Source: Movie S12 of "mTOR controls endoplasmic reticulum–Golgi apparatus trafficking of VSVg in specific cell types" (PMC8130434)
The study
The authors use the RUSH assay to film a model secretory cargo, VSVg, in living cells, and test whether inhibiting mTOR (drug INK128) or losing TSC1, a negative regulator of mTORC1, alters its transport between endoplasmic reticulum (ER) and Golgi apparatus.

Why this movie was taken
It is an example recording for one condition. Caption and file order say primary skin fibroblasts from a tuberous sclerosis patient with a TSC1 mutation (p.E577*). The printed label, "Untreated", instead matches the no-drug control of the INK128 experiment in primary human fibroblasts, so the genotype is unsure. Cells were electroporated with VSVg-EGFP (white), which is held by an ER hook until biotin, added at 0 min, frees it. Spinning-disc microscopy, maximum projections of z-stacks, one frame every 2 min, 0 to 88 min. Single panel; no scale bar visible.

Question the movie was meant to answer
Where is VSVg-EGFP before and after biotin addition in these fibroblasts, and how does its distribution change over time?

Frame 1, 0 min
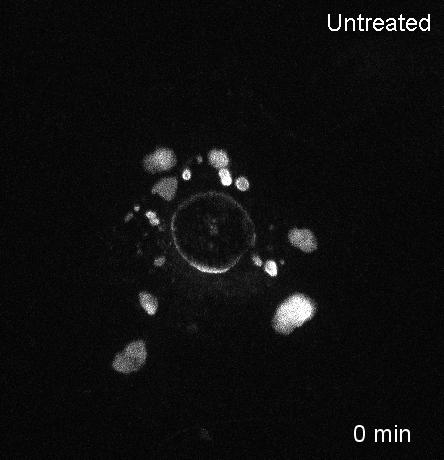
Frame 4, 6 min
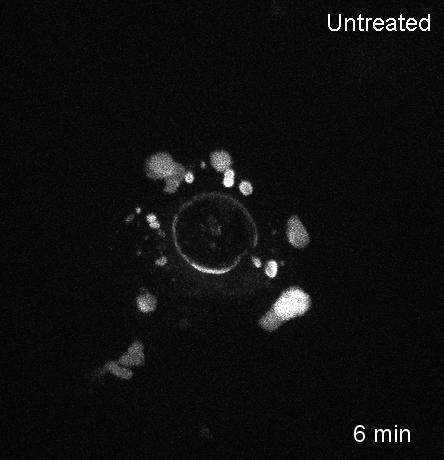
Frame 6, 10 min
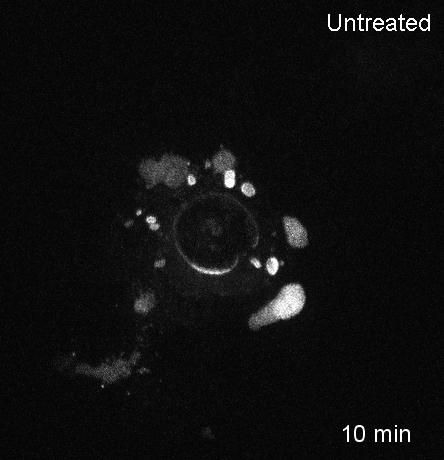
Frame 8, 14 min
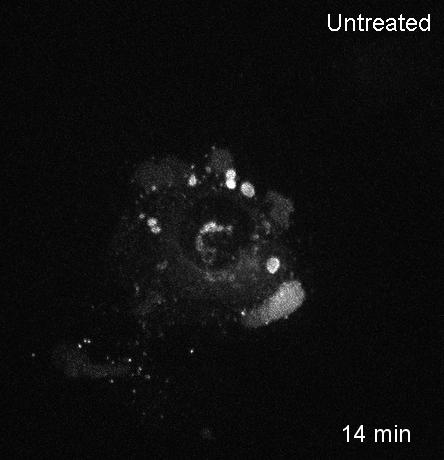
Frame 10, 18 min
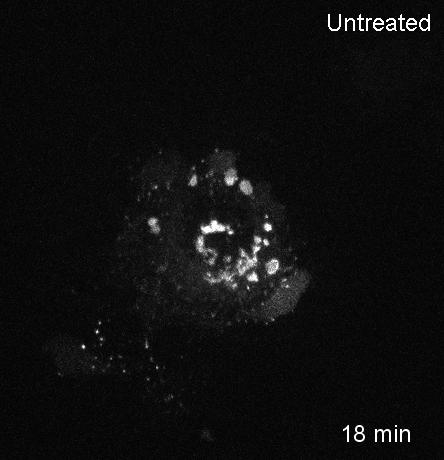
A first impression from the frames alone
Stores release in a rough order, the small densest ones last, despite shared biotin exposure. Seen: the dim, large deposits spread first (about 8-14 min) and the brightest large deposit follows (about 14-22 min). The paired dense bodies above the nucleus fade at about 18-26 min, one body opens at 76-82 min and several never open. Biotin enters cells readily, so access alone is an unlikely explanation. Inference: packing density, cross-link number or ER connection could set each store's release time, with each behaving as a semi-independent unit. The brightest large deposit opening early shows that brightness alone is not the rule.

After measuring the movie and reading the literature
Clumps of trapped cargo open at different times
In one skin cell, 10 of 15 clumps of a protein held in the endoplasmic reticulum opened within 16 minutes of the release signal, two opened later (at 22 and 80 minutes) and three stayed compact to the end of the 88-minute film; why they differ is untested.

The tests that would settle the cause were not possible: other cells with timing, organelle markers, an altered hook. The one test possible, brightness against opening time inside this cell, gave a weak answer. What follows is one cell and fifteen bodies.

At time zero the hooked cargo VSVg-EGFP sits in the nuclear envelope and in bright bodies. Ten of fifteen fall below half intensity by 16 min, including all seven large deposits, the brightest of them last. The pair above the nucleus follows at 22 min, its neighbour C at 80, and three keep most of their peak to 88 min. Release is dissolution: the brightest body spreads while it dims and the Golgi region nearly triples. C later smears out along the nucleus.

'The small densest last' goes too far. Three of eight small bodies left by 16 min. Late bodies are brighter (p=0.028) and nearer the nucleus (p=0.037), but uncorrected, with clipped pixels. Body 12 speaks against both: it is nearest the nucleus, its peak overlaps that of late bodies, and it left at 14 min. Among large deposits brightness predicts nothing (rho 0.07). Late and early bodies do not differ significantly in area (p=0.25). 'Never' also depends on the measure: by integrated signal E halves at about 60 min, and G loses a quarter. Several lasting bodies dip together at 14-22 min and C recovers, so focus may contribute.

Biotin reaching the cell slowly is a documented problem in RUSH, so the first reader's premise is too strong. Neighbours opening 12 to 70 min apart suggest something local as well, whether link density, poor access, or a different kind of body. Fig. 3d shows that deposits as a class are lost only with biotin. I put crosslinked ER aggregates with different thresholds at about 40% and two unlike populations at about 30%.

Repetition is untested. Five movies opened show no such deposits and seem misfiled. Stills are mixed: some fibroblasts keep bodies at 30-38 min, in one case far from the nucleus, and others have lost nearly all by 90 min.

The paper shows this cell as Fig. 3a Untreated, making the movie a drug-experiment control rather than the TSC1 patient cell, and plots only Golgi intensity. The nearest paper opened, PMC12708715, reports unequal delay between cells; inequality within one cell is what remains new. In this cell, Golgi filling reflects deposit dissolution as well as ER export (inference).

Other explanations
1. Two populations, about 30%: D, E, G (perhaps C) are sealed, irreversibly aggregated or ER-phagy/lysosomal bodies, not releasable stores. For: 11 of 15 gone by 22 min, then a gap; compact for over an hour. Against: C opens at 80 min, E and G lose signal; EGFP dims in acid (established knowledge); no marker.
2. Slow or unequal biotin supply, about 15%: delayed release in high-expressing RUSH cells is documented (PMC12708715), so 'biotin enters readily' is too strong. It may explain the initial lag; neighbours 12-70 min apart need local soaking-up or poor access as well. Not tested.
3. Position, about 5%: late bodies are nearer the nucleus (p=0.037), but body 12, the nearest, is early, and in Fig. 3a INK128 the remaining bodies are distant.
4. Focus, saturation, bleaching, display or tracking error, about 10%: cannot make bodies spread and the Golgi fill, but can account for the shared dip at 14-22 min and makes the brightness ranking unsafe. D's identity through 24-40 min rests on hand-set waypoints.

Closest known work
PMC12708715 (opened, passages) is nearest: RUSH cells differ in delay after biotin, longer with high cargo and hook expression; biotin methyl ester makes release uniform. Same: release less synchronous than assumed. Left as new: unequal release among stores inside one cell, seen once, without a cause.
PMC8130434 (source, opened): same cell, Golgi kinetics only.
Not opened, abstracts only: PMC8486381 (ER misfolded-protein condensates sent to lysosomes), PMC9076838 (BiP resolves ER aggregates), PMC8430881 and PMC2737311 (OSER bodies from overexpressed membrane proteins); none mentions ordered, triggered release. The search covers only titles and abstracts of open papers.

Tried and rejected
Density as rule: no relation among large bodies (rho 0.07), not significant among small (0.65, p=0.11). 'Small ones last': rejected, 3 of 8 small left by 16 min. Size as rule: late vs early area p=0.25. Nearness to nucleus: body 12 contradicts it. Automated peak tracking swapped D and TL2 and lost C, so hand-guided tracks were used. Body 12 after 14 min discarded (Golgi overlap). Whole-frame total not used: jumps reflect an integer background median. Growth of G suspected by eye; area stays 137-159 px, so rejected.

